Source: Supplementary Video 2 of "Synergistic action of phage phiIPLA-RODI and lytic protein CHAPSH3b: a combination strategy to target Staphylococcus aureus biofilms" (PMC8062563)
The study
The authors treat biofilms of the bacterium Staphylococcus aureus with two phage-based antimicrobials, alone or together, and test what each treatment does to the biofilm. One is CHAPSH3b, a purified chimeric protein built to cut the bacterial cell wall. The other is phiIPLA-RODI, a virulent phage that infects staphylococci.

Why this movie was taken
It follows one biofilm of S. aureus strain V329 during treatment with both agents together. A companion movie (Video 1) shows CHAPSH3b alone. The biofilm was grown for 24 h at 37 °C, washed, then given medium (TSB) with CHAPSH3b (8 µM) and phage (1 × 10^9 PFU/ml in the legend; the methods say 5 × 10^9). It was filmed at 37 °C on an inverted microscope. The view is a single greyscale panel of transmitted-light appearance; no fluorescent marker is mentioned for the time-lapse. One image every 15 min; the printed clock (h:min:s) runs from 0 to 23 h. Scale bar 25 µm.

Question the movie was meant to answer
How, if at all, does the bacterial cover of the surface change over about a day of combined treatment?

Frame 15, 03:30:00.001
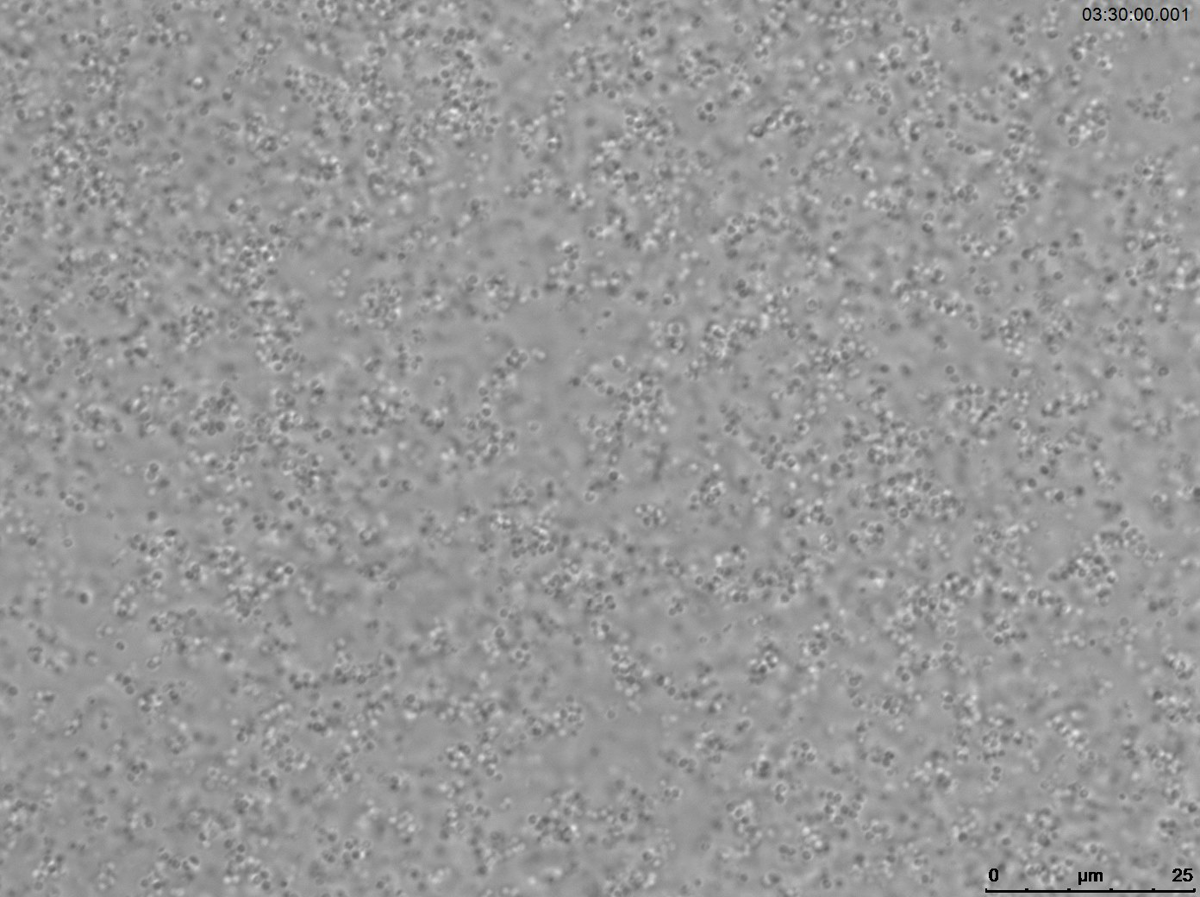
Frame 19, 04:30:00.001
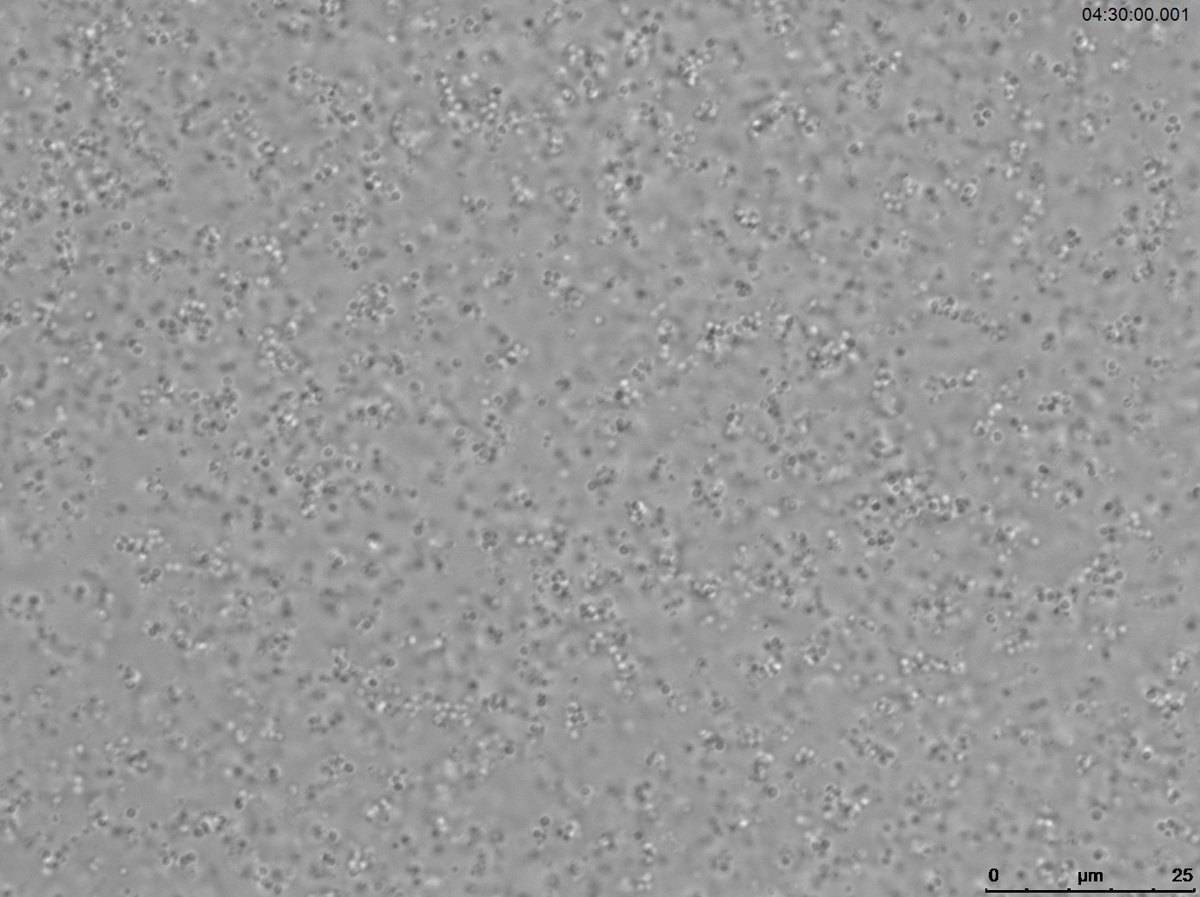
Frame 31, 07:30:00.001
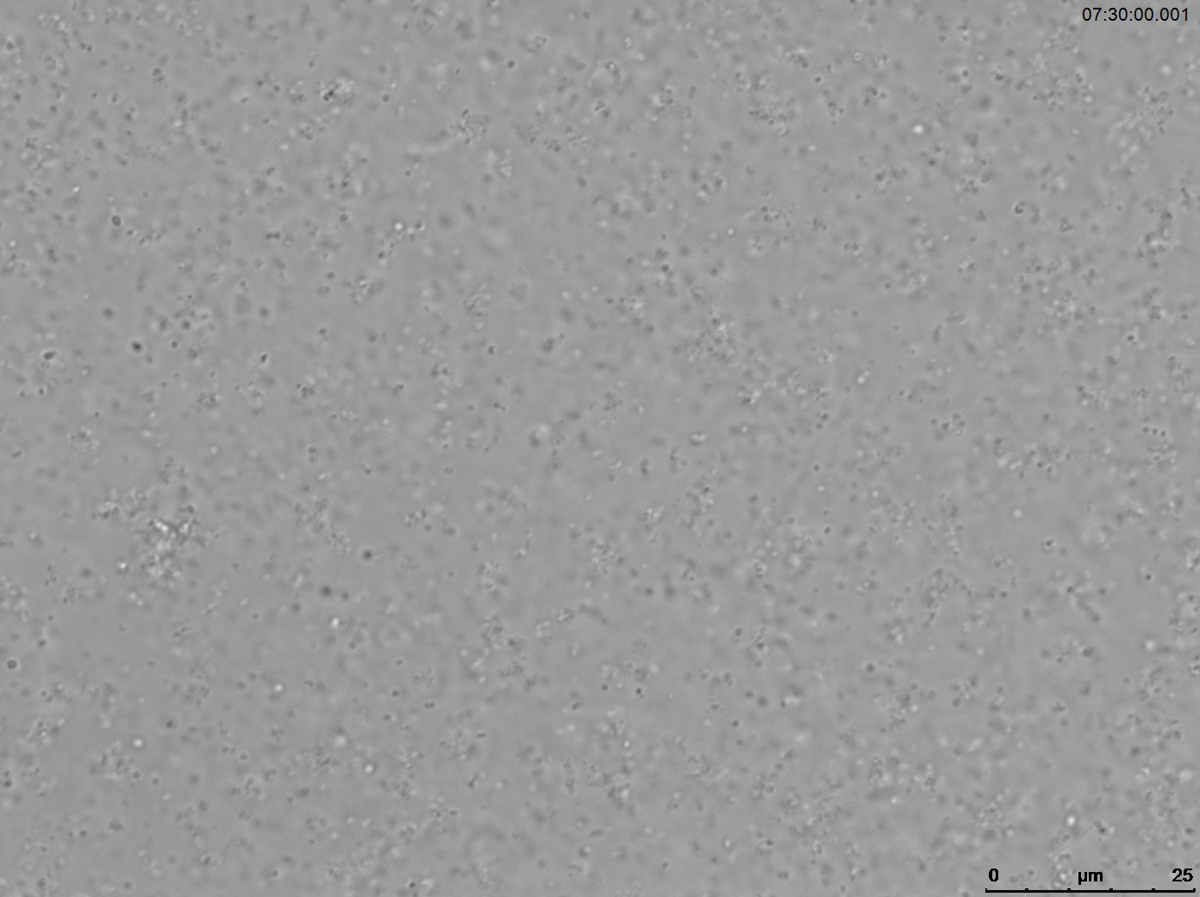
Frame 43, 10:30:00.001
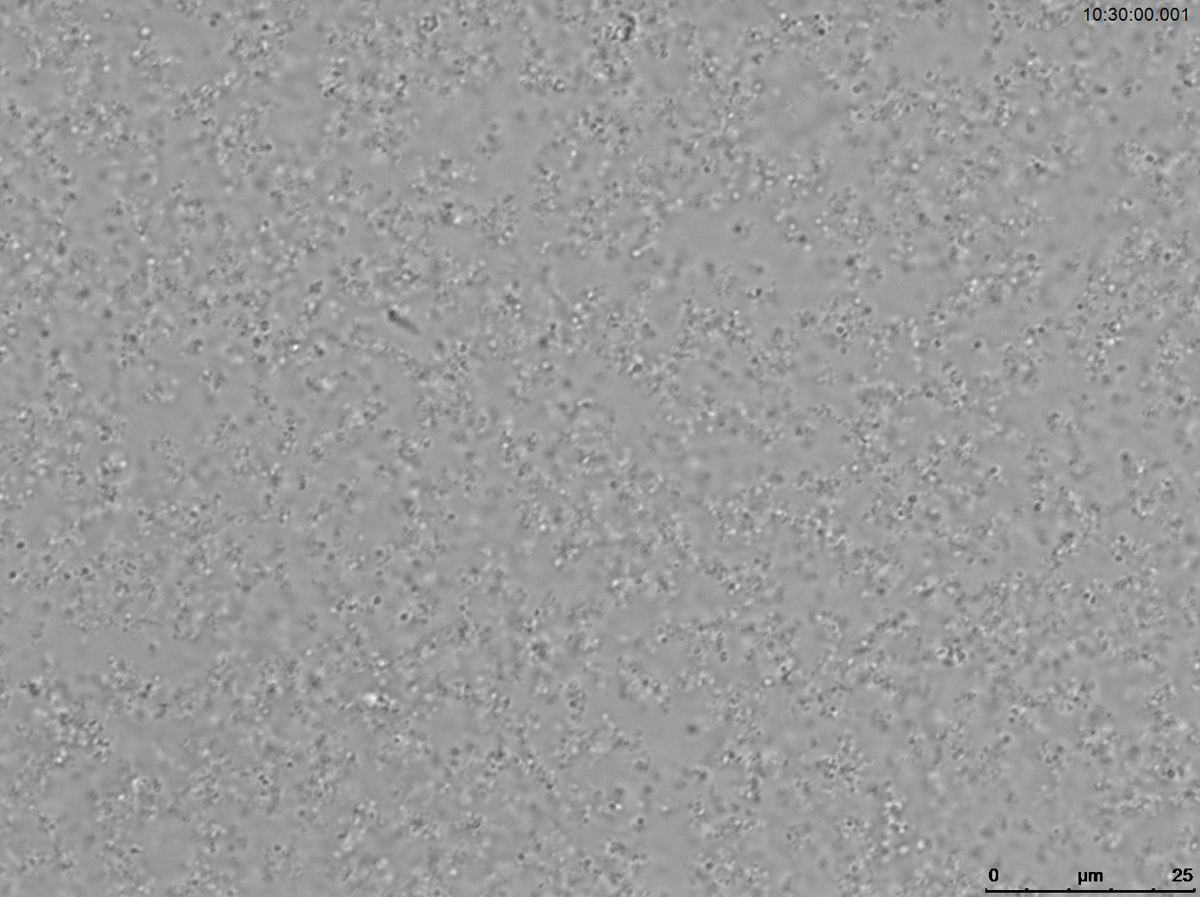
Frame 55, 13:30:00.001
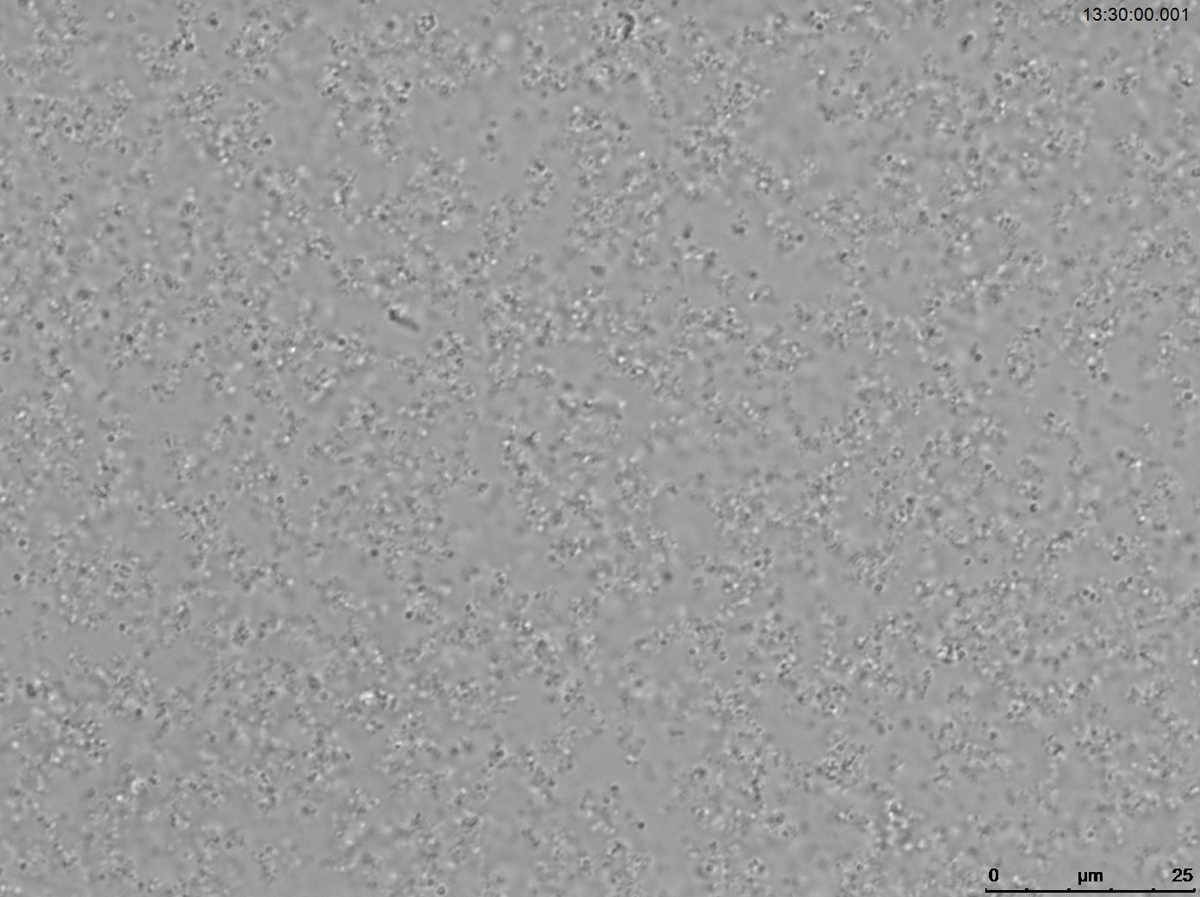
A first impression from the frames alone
Bacterial material returns between 7 h 30 and about 9 to 10 h, then stops near half cover. Seen: a surface with only faint remnants at 7 h 30 becomes covered across the field by small, irregular specks and ragged clusters by about 9 h, and the gain is nearly over by 10 h. By the notes' measurement, about half look narrower than 0.75 µm, against a quarter of the bodies at 4 h 30. Established: lysed cells leave wall ghosts and DNA, and small particles settle slowly, so a delay of hours between release and settling is plausible. Inference: late settling of ghosts is the simplest reading. A less obvious one is abortive regrowth: survivors multiply out of view or in suspension, then phage or enzyme kills them and their debris falls onto the surface. The return falls within the period when the enzyme-alone biofilm refills, so an arrested recovery deserves a test. A focus shift could exaggerate the emptiness at 6 h 30 to 7 h 30.

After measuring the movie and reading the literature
Small specks resettle after phage-enzyme clearing
In one movie, a bacterial film almost cleared by an enzyme plus a phage was covered again within about two hours by small specks that had mostly not been in place before and then largely stopped arriving; they look more like remains than regrowing cells, but nothing in the movie tests whether they are alive.

Whether the returning material is alive is untested: the movie has no dye, no focal stack, and nobody sampled the liquid. What is seen is a return of material.

The enzyme and phage thin the S. aureus film until 7:15. Contrast then climbs from 5.6 to 9.4 by 9:00 and 9.9 by 10:30, with half-rise within 0.25 h in 16 of 16 tiles. Most of this material was not there before: of 150 strong patches at frame 45, 7 match the same place at frame 31 and 131 at frame 44. Ragged clusters come already formed and moving, and one dark streak enters between frames 34 and 35 and remains. Blurring does not reproduce the minimum. Arrival from outside the focal layer is therefore the better reading, though a focus shift may contribute: bodies narrow from 0.85 to 0.65 µm at frames 26-31, before the return, and remain narrow. The narrowness cannot then be credited to the newcomers; it fits lysed remnants in both groups, or a new focal plane.

The gain slows sharply but does not end: counts creep up 14-41% from 10:30 to 23:00, depending on threshold, and 66 of 150 patches are still recognisable at the end. 'Half cover' depends on the threshold.

Enzyme alone, the only other movie, refills from 5:15 with wide bodies that keep moving, to near-complete cover. Its rise is also linear, and at 7 h its plate counts fall as far below the visible bodies as in the combination (0.012 and 0.014). So kinetics and 7 h counts do not show that the combined return is dead. The better evidence is late: at 24 h culturable units per visible body are 0.03-0.04 in the combination and 0.39-1.7 with enzyme alone, and the stained 24 h image is mostly orange to red. These come from other, washed samples, and the low adhered stain in Fig. 1f warns that much of the late layer may wash away.

I put 65% on mostly non-viable remnants arriving, with the original film a likelier source than a second, killed generation (22%). Living cells, as the paper implies, get 18%. The abrupt onset remains unexplained.

The paper prints the 7 h and 24 h frames and speaks of slowed proliferation, but does not time the return. A microbalance study already allows for redeposited lysed residues. What remains new is small: one unreplicated movie in which late cover may not be regrowth.

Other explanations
1. Abortive regrowth (22%, within the 65%): survivors multiply elsewhere, are killed, debris falls. For: delayed onset; highest MOI at 7 h (510.8). Against: attached CFU flat from 5 h (about 10^5.13) to 7 h (about 10^5.05); no dimming of mean light before the return (lamp uncontrolled, weak). The liquid was never sampled.

2. Living cells, arriving or slowly multiplying, the paper's reading (18%). For: CFU rise 7 to 24 h, slow creep in counts after 10 h (+14 to +41% by threshold), occasional cell-like round bodies, and the enzyme-alone return that is also linear. Against: early rise too fast for division in place (first apparent doublings 6 and 12 min, baseline-dependent), 24 h CFU ratio 0.03-0.04, small width. A living minority is likely.

3. Focus change (7%). For: width of the strongest 200 falls from 0.85 to 0.65 µm over f26-f31 and never recovers, while Video 1 shows no such fall when it clears; a focal shift there could exaggerate emptiness or smallness. Against: blurring f43 to SD 6.6 gives width 0.95 µm and period 18.2 px, f30 has 0.72 and 13.9 (blur is a crude defocus model); the streak enters in one interval; patches do not reappear in place.

4. Material swept in from elsewhere in the well, or loss/gain of stickiness (10%). Equal timing over 143 µm does not exclude it.

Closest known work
Nearest opened on mechanism: PMC11772602 (passages). S. aureus on a quartz microbalance with lysostaphin or phage; the frequency signal under phage 'combines the growth, lysis, and the possible deposition of lysed bacterial residues'. Same: residues may redeposit. Different: flow sensor, no imaging, no delayed pulse, no combination. 
Nearest on experiment: PMC8062563 (opened), the same movie, read as slowed proliferation. What is left as new: the timing and shape of the return, that its patches were not in place before, and the narrow bodies.
PMC5573737 (opened, keyword search, no match): CHAP-SH3b on S. aureus biofilm by real-time impedance.
PMC11335607 (opened, keyword search, no match): phage rodi plus depolymerase.
PMC11934314 (opened): CHAPSH3b with a phage on S. epidermidis; culture regrowth only in the passages returned.
PMC9495459 (abstract only): biofilm tends to grow back several hours after phage. Literature search limited to open titles and abstracts.

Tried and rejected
Splice or repeated frame: clock and correlations continuous. Coherent drift: mean good-tile shifts under 2 px, but only 19-36 of the tiles match well in f30-36. One-sided sweep: 16 of 16 tiles within 0.25 h. Defocus by blurring does not give the minimum. Crowding as the whole cause of small size: density-matched tiles 0.83 vs 0.67 µm, but isolated bodies 0.96 (f19), 0.76 (f35), then 0.87 and 0.83 (f40, f60), so much of the gap closes. Dropped as evidence: abrupt one-interval landing of patches (equal in all sets), small width as a mark of the arriving bodies (narrowing begins at f27), plate-count mismatch at 7 h (equal in enzyme alone), and 'stays put' without limit (66 of 150 at f93).

